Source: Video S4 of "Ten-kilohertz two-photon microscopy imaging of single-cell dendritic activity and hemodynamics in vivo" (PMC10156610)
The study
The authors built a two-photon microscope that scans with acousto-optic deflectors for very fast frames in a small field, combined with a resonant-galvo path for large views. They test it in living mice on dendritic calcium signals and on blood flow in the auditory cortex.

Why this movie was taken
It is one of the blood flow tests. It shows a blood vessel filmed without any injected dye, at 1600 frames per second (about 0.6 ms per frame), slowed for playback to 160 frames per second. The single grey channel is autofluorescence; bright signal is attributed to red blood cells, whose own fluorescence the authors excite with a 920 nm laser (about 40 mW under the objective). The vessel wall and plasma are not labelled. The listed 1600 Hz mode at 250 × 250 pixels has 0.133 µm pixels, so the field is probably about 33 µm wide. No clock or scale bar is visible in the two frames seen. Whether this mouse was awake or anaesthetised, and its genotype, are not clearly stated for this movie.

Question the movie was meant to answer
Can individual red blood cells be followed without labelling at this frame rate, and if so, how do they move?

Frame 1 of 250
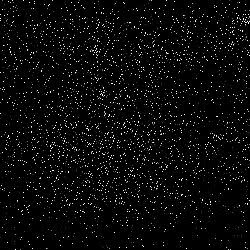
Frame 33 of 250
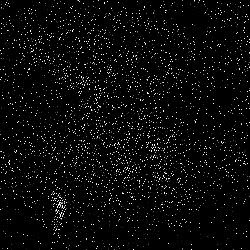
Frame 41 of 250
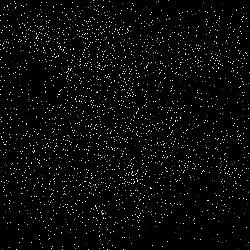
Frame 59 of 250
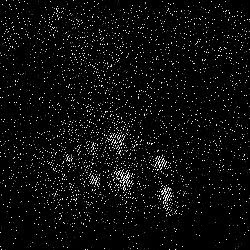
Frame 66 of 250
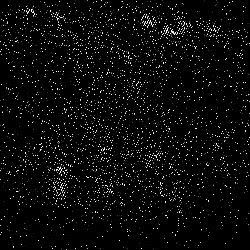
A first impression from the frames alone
The bright blood cells are too few and too small for ordinary red cells and may be platelets or a bright red-cell subset. Seen: usually only one or two distinct cells occupy a lumen about 17 µm wide, and the brightest are compact bodies about 1.5 to 2 µm across. Established: mouse blood holds roughly ten million red cells and one million platelets per microlitre, with reticulocytes a few percent of red cells and leucocytes far rarer. Inference: an optical section 2 to 3 µm thick (assumed) through this lumen should hold about ten red cells, about one platelet and fewer than one reticulocyte. The observed number and size fit platelets at least as well as red cells, so the background's attribution to red cells is not secure. If these are platelets, the movie shows dye-free platelet tracking. Red cells seen edge-on or only partly in focus remain possible.

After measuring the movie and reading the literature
Label-free "red cells" look too sparse and small
The glowing bodies that the paper tracks as red cells in a dye-free vessel are several times rarer and smaller than mouse red cells should be, but the movie cannot tell whether they are platelets, partly focused red cells or a bright minority of red cells.

What these bodies are has not been tested, and the movie cannot settle it. No cell-type label or spectrum exists, and my one identity test failed its control.

In a dye-free cortical vessel about 17 µm wide, small bright bodies stream upward. The authors call them red blood cells. The first reader found them too few and too small, and the pixels agree.

In 250 frames I counted 559 bodies in the main lumen at the middle threshold, and 950 or 411 at looser or stricter ones. Each movie frame probably combines two raw exposures, so each body is drawn twice. One event in Figure 4f supports this: its four consecutive raw positions fall in movie frames 76 to 78, two of them together in frame 77. A few clean chains agree, but the automatic pairing test was weak, the frame-to-frame correlation did not peak where simple doubling predicts, and the figure's time label does not match. With halving, an exposure holds 0.8 to 1.9 bodies; without it, 1.6 to 3.8. Textbook densities and the measured axial resolution predict roughly six to nine red cells and about one platelet.

Of 236 fitted bodies, the median was 1.6 by 1.0 µm and only about 24 exceeded 2.3 µm in length, against about 6 µm for a mouse red cell. Motion during the scan is too small to explain this. Bodies were similarly small in both other dye-free movies, though a tenth in one exceeded 2.9 µm.

Red cells do glow under this laser in the authors' smear. About three quarters of the lumen's excess light remains after masking the bodies, so crowded red cells may form the glow while a brighter minority stands out. Platelets fit that minority's number and size. Red cells edge-on or partly in focus are equally likely: the detector prefers compact spots, brightness is continuous, and the smear's scale bar makes its red cells look only about 3.7 µm wide.

The laser beat behind the hatching showed no clear lifetime difference between bodies and lumen, but the dye control also failed.

The passages and figures I read give no count, size or identity check in vivo. The nearest outside paper that I opened measured isolated human red cells at 760 nm. Searches found no label-free platelet tracking. New here is the mismatch itself; platelet identity is a suggestion for a labelled experiment.

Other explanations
(1) Ordinary red cells seen edge-on or only partly in focus (about 35%). For: smear red cells glow and many are rings; by the smear's own bar they look only about 3.7 µm wide by eye, so its scale may be off; broad dim cells would be missed. Against: about 6-9 expected in section; only about 24 of 236 bodies exceed 2.3 µm.
(2) Bright red-cell subset (reticulocytes, photoproduct- or porphyrin-bearing cells) or microparticles (about 22%). For: rarity. Against: reticulocytes are at least red-cell sized and rarer than the count. Untested.
(3) Leucocytes or GFP-expressing cells (about 6%): too small and too many; genotype for this movie not stated.
(4) Noise or display artefact (about 2%): bodies move with the flow, match Fig. 4f and are almost absent from quiet tissue. The hatching is a laser-pulse/pixel-clock beat (0.2 cycles/pixel on the fast axis, as an assumed 80 MHz laser sampled at 100 MHz would give).
(5) Pairs as two rims of one biconcave cell: disfavoured by Fig. 4f, where the same positions are separate raw frames of one body.

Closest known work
PMC10156610 (source, opened): nearest; same data, bodies attributed to RBCs, no in vivo identity test. 
PMC5430894 (opened, passages only): two-photon autofluorescence of isolated human RBCs at 760 nm, fast component about 100 ps, plasma several times weaker. Same: label-free two-photon RBC signal. Differs: 760 nm, human, no flow, no counting, no platelets in the passages read. 
PMC9191662 (opened by keyword only; no match for platelet, label-free, autofluorescen, white blood): kilohertz two-photon blood flow in mouse brain; same setting, not this question as far as searched. 
PMC9879988, PMC6593091 (not opened; leads only): label-free RBC imaging by third-order signals; red-cell age and fluorescence.
Left as new: only the count and size mismatch in these movies, and the undeclared double exposure.

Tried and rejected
Lifetime from laser phase: bright bodies modulation 0.717±0.016, lumen 0.702±0.003, tissue 0.657±0.005, body phase shift -0.20±0.02 rad. Isolated RBCs with a roughly 100 ps decay might have stood out and did not, but the dye control also failed (bright vessel 0.633, dark tissue 0.635), so the test has no shown power either way. 
Two rims of one cell: disfavoured by Fig. 4f. 
Scan compression along the flow: rejected, the fast axis is vertical. 
Dim red cells from residual motion with bodies masked (peak -43,-5): real, but sub-threshold bodies could produce it. 
Speed: the chains give 5.6-6.1 mm/s in S4 under double exposure (mispaired frames included), below 8.6-9.98 mm/s in SD005-6 and the paper's mean of 9.47; vessels may differ, so this is unresolved. 
No further tests could be run: the call budget is spent.

